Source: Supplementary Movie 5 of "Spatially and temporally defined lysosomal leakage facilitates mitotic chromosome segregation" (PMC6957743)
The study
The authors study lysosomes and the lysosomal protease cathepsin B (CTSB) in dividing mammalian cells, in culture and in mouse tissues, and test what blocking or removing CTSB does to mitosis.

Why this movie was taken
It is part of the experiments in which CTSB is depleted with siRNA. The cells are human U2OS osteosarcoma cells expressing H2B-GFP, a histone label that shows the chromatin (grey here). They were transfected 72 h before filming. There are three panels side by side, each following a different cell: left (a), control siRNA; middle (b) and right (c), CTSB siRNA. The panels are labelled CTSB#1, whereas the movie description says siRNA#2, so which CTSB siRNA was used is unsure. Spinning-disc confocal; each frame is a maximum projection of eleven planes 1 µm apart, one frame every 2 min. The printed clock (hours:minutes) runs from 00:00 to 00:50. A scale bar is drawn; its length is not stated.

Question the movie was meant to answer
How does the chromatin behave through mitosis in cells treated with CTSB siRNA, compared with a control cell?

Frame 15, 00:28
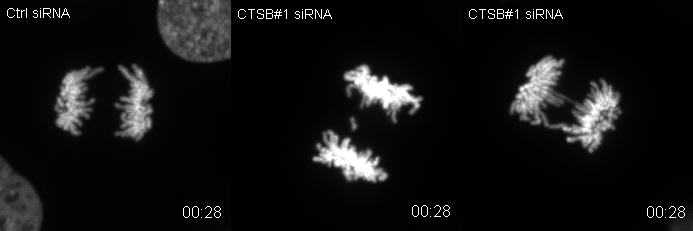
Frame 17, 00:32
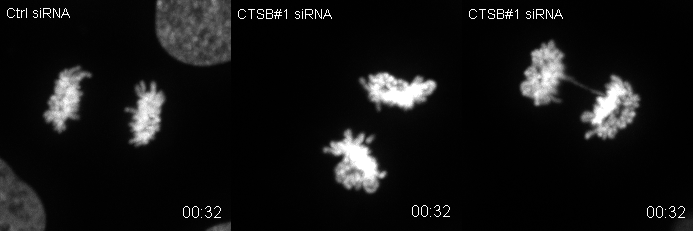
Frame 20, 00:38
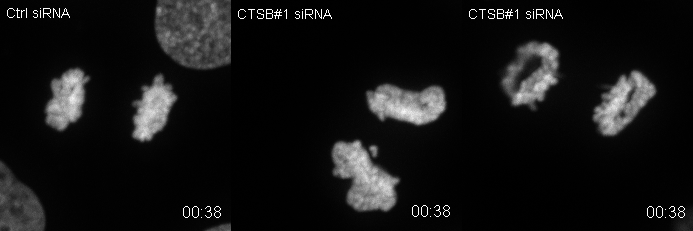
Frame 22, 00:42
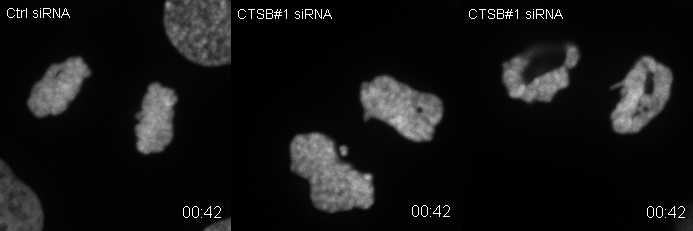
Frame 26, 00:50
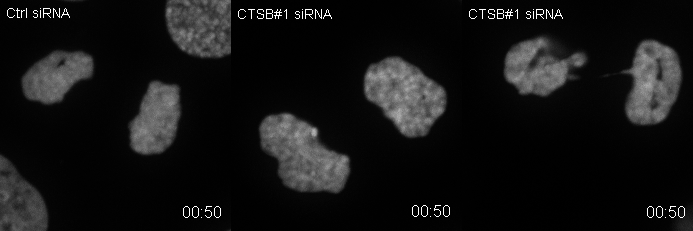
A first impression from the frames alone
A pointed chromatin spur on the upper daughter faces the free piece and disappears as the piece docks on the other daughter. Seen: a trailing arm on the inner edge of the upper set (00:30-00:34) is not fully absorbed when the mass smooths. It stays as a small spur, looks sharp and pointed at 00:42-00:44, is blunt at 00:46 and is gone by 00:48. Over the same 4 min the free piece goes from clearly separate (00:44) to touching (00:46) to overlapping (00:48) the lower daughter. The notes do not mention the spur. Established: a nuclear tip pointing at missegregated chromatin can mark a thread under tension, and some anaphase threads carry too little histone for H2B-GFP to show. Inference: an unseen thread may have joined the upper daughter to the piece and then been cut or resolved, letting the piece settle on the lower nucleus. That would make the piece part of a bridge, so both treated cells would share one defect: incompletely resolved sisters. A late-absorbed arm with coincidental timing is the simpler alternative.

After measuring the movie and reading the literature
Nuclear spur: probably a late-absorbed chromosome arm
A small spur on one daughter nucleus is real and vanishes about when a stray chromatin piece meets the sister nucleus, but spurs of similar size and duration were seen in 2 of 5 other cells without a bridge or a piece between the daughters, and no thread to the piece is visible, so coincidence is the likelier reading from this single cell.

As a dividing cell's chromosomes settle into two nuclei, trailing arms are drawn in last. The question is whether one leftover arm, a spur on the upper daughter of a CTSB-siRNA cell, was held by an invisible thread to a stray chromatin piece and freed as the piece met the lower daughter. This is one event in one cell. Depth, and threads without histone, cannot be tested in these projections, so the cause is untested.

The spur is seen. It is 7.0 px at 00:30, about 3 px at 00:40, 4.6 px at 00:42-00:44, 2.0 at 00:46 and absent at 00:48 (second threshold). The brief regrowth may be segmentation or a pull. It lies within 37 degrees of the line to the piece, as an inward arm might.

The docking is less clean than described. Piece and lower nucleus already join at 00:32 and 00:36, and the piece then keeps a similar offset while that nucleus nearly doubles in area. I infer that nuclear expansion accounts for much of the final contact. It still coincides with the spur's blunting.

No thread is visible: the excess along the line is at most 0.54 grey levels, against up to 0.76 on blank control lines and 6.8 or more for the neighbouring cell's bridge. This excludes only histone-bearing threads above about 2 levels.

Late spurs occur elsewhere. At least 16 minutes after anaphase they are present in 2 of 5 cells without a bridge or a piece between the daughters (2 of 8 daughters), and in 1 of 4 daughters of cells with a piece. But the comparison is weak. Of the two positive cells, the DMSO one has a faint object beside its other daughter and the other was given ConA. The siRNA control and the second DMSO cell have none (0 of 4 daughters).

A related event favours a broken link. In a ConA cell, chromatin between the daughters splits, both daughters carry a protrusion, and a piece is left beside one nucleus. There the opposite spur is gone at least three frames before the piece makes contact, so the two need not be linked.

The paper shows this cell, marks the piece as a lagging chromosome and leaves the spur unmarked. It already suggests that telomere-positive fragments come from broken bridges. Tethered fragments are known from Drosophila (reviewed in PMC7289584), with the tether on the receiving nucleus.

I judge a late-absorbed arm with coincidental timing about 75% likely, the stump of an earlier link 14%, a persisting unseen thread 7-8%.

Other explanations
1. Unseen histone-poor thread joining spur to piece until about 00:44-00:46 (about 8%). For: direction, f22-23 regrowth, same-interval change. Against: no thread above about 2 grey levels; piece met the lower set earlier (f17, f19); its offset stays in one band. H2B cannot exclude it.
2. The spur is the stump of an earlier link whose middle became the piece, with no tether left by 00:42 (about 14%). For: beaded arms span the gap at 00:26 where the piece is seen at 00:28. Also for: in Movie 3 lower cell (ConA) chromatin between the daughters at f31-32 splits at f33 into parts next to each daughter; both daughters have a protrusion at f34, the left one is gone by f36, and a free piece stays beside the right daughter, reaching it at f39. In Movie 4 a bridge detaches from one daughter and shortens onto the other at f22-25. So stumps plus pieces do arise this way in this cell line. Against: the f15 arm that becomes the spur cannot be matched to the one that spanned the gap; in Movie 3 lower the spur goes 3 or more frames before contact, and it is gone by 12 min after anaphase.
3. Display or projection artefact (about 3%): two thresholds agree and the middle cell is unsaturated from f20.

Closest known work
Nearest opened: PMC7289584 (review, passages read), describing Karg et al. and Warecki et al.: in Drosophila, lagging acentric fragments stay joined to the main mass by thin DNA tethers and pass back through an open channel. Same: tether to a free piece. Differs: there the tether leads to the receiving nucleus; here the spur is on the other nucleus and no tether is seen. The Warecki paper itself was not opened (a guessed id gave an unrelated paper).
PMC6957743 (source, passages read): fragments probably from broken bridges after CTSB loss; no spur.
PMC2851613 (passages read): HeLa H2B-GFP; micronuclei and nuclear buds from bridges or lagging chromatids. Differs: replication stress; the passages returned do not describe a bud lost as a piece docks.
PMC11346515 (passages read): volume rises in telophase; one anaphase with long thin chromatids ascribed to catenation near telomeres. Background.
PMC8565832, PMC9700735 (not opened, abstract openings): PICH on bridges and ultrafine threads.
Left as new: only the description of one spur lost near the time of one docking, n = 1.

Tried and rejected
Scripts failed on array shape. The first spur measurement in Movies 2 and 3 used a threshold under the file background and was discarded (redone in 37). Thread search with injection and a visible-bridge control: none found. My first draft said the control daughters met the refutation test and that the other cells had no obvious piece; counting more daughters and brightening Movie 2 weakened both, and Movie 3 lower cell and Movie 4 gave support to the broken-link rival that I had not looked at. Movie 5 right cell left out of the spur count because its bridge stump counts as a protrusion. Left daughter of Movie 3 left cell is lobed and upper daughter of Movie 2 upper cell leaves the field; neither was counted. A 1.3 um protrusion in Movie 3 lower at f39-40 is the joined piece, not a spur.

